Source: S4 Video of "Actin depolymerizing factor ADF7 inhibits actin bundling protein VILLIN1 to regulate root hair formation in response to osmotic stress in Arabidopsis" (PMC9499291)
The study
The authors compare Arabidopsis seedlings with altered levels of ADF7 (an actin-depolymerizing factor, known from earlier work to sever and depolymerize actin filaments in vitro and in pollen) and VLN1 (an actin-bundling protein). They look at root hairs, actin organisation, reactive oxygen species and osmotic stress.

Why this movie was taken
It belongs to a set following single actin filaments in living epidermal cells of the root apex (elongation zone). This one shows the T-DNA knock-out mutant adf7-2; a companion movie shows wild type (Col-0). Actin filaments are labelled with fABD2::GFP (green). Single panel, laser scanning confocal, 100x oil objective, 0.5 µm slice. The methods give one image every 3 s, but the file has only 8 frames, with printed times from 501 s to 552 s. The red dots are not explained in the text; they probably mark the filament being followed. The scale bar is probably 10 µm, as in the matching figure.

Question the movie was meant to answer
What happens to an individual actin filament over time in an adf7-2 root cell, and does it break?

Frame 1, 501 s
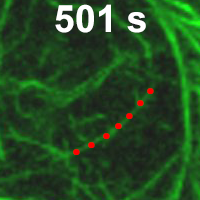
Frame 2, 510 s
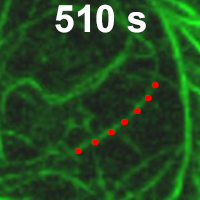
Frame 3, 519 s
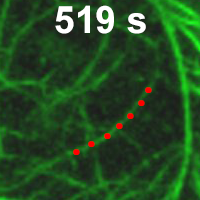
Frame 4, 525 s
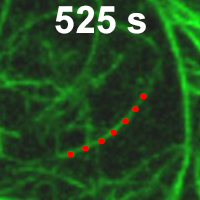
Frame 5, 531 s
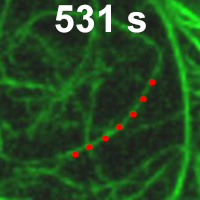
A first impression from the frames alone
A transient side strand reaches the followed filament and disappears as the filament's middle brightens, a possible zippering event. Seen: at 510 s a fine strand lies obliquely between the followed filament's middle and the flanking bundle, with its near end short of the filament. At 519 s the near end is roughly 1 µm closer and touches or nearly touches it. By 525 s the strand is no longer recognisable, and the filament's middle, at about that contact site, is brighter; at 531 s the brightest stretch lies close to the same place. Established: fABD2::GFP brightness rises roughly with filament number, and plant bundles can form when filaments meet and zip together. Inference: the side strand may have been captured and laid along the followed filament. Survival without ADF7 could then reflect bundling as well as loss of severing. Coincidental disassembly plus a focus change remains possible.

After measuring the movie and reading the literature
Thin actin strand touches neighbour; zippering unproven
In one mutant root cell a thin actin strand touches a tracked actin filament almost at a right angle and is gone six seconds later, but the brightness change that follows cannot show whether the strand was zipped onto the filament or simply disappeared.

What cannot be tested comes first. The decisive steps, between 519 and 525 s, are not in the file, and one 0.5 um slice cannot tell disassembly from movement in depth. The claim rests on one strand in one cell.

That strand is real. It stands 23-30 grey levels above its flanks at 510 and 519 s, where random lines reach 19 at the 99th percentile, and is absent at 501, 525 and 531 s. Its near end is separated from the followed filament at 510 s and joined to it at 519 s, while its far end barely moves. It looks like a tip extending towards the filament, or rising into the slice. It is gone at 525 s.

The brightening is ambiguous. To the right of the contact, filament brightness rises from 231 to 367 at 525 s and falls to 255 at 531 s; centred on the contact it rises from 280 to 435 and is still 402 at 531 s. Depending on window width and position, 1.8% to 43.5% of windows in other intervals gain as much. The brightest patch was already bright at 501 s. Right of the contact the filament was also narrowest at 525 s, which hints at better local focus, although bundles and background did not brighten.

For zippering: the strand vanishes just after contact, the gain is near one strand's brightness, and the S5 fork speed of about 1.1 um/s would suffice. Against it: the strand meets the filament at about 81 degrees, compared with about 11 degrees in S5, no fork is seen, and part of the gain is lost. S5 is only a rough control, because its merged stretch is dimmer than the sum of the two strands in the same frame and one strand brightened while still separate.

Loss of faint strands is common: 17 of 41 segments in this movie and 7 of 11 in S2 are unmatched in the next printed frame. This count does not identify the cause. I favour ordinary turnover or movement in depth (about 75%) and leave zippering at about 20%.

The source paper prints these frames as its severing example without marking the strand and shows bundling separately, more frequent in adf7-2 and rarer without VLN1. Catch-and-zipper bundling in plants is established, and bundling slows cofilin fragmentation in vitro. Even if real, the event would be a known kind. The modest caution is that single-filament status is assumed from low intensity.

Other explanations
1. Capture and zippering (about 20-22%).
For: contact before loss; gain close to one strand's brightness; part of the gain kept around the contact; the S5 fork retreats about 1.1 um/s (fork positions read by hand), so a 4.3 um strand could zip in 6 s; at the paper's adf7-2 rate about 3.6 bundling events would be expected in a 17 x 4.3 um strip in 51 s (inference from Fig 4D).
Against: steep contact, no fork, gain lost on the right side, 1.8-43.5% of other windows gain as much, bright patch already present.
The positive control is weak: in S5 the merged stretch is 821, 856, 1094, 987 in frames 3-6, below the same-frame sum of the two separate strands (1071, 1100, 1214, 1235), and the yellow strand alone rose from 500 to 873 while still marked separate. Bright pixels in S5 are partly saturated (153-332 px). So brightness adds only roughly and also varies without merging.
2. Whole-field focus change alone (under 5%): bundles and background did not brighten, though one sharpness measure rose. A local depth change is part of the best explanation and cannot be separated here.
3. Compression or splice artefact making the strand (under 3%): present in 2 frames at 23-30 grey levels, no drift.

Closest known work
Nearest: PMC9499291 (source; passages and Figs 3, 4 opened): higher bundling frequency in adf7-2 and annotated merging; same kind of process, this strand not noted.
PMC3426786 (review, passages opened): plant actin bundles form by 'catch and zipper'; fine filaments turn over fast; bundling and unbundling remodel the cortex. Not about ADF7.
PMC13280191 (passages opened): villins and other crosslinkers bundle by 'catch and zipper'; a model without crosslinkers.
PMC6600335 (passages opened): bundling frequency in guard cells; other cell type.
PMC10949937 (passages opened): two-filament fascin bundles are fragmented about ninefold more slowly by cofilin; purified, non-plant proteins.
Left as new: nothing general; only one unannotated, ambiguous contact in a printed movie.

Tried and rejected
Drift and whole-field focus as the cause: not supported. Per-bin brightness change: too noisy, frame-to-frame SD 93, replaced by sliding windows, then varied in width and position, which weakened the result. S5 as a clean additive control: rejected, merged brightness is below the same-frame sum. Segment loss as a genotype comparison: S2 and S3 have only 11 and 1 segments. My first version contained a meaningless statement about S2 segment losses and an S5 comparison across different frames; both are corrected here. Not run: spread from contact (frames absent), z-stack (absent), S7 (five-movie limit).

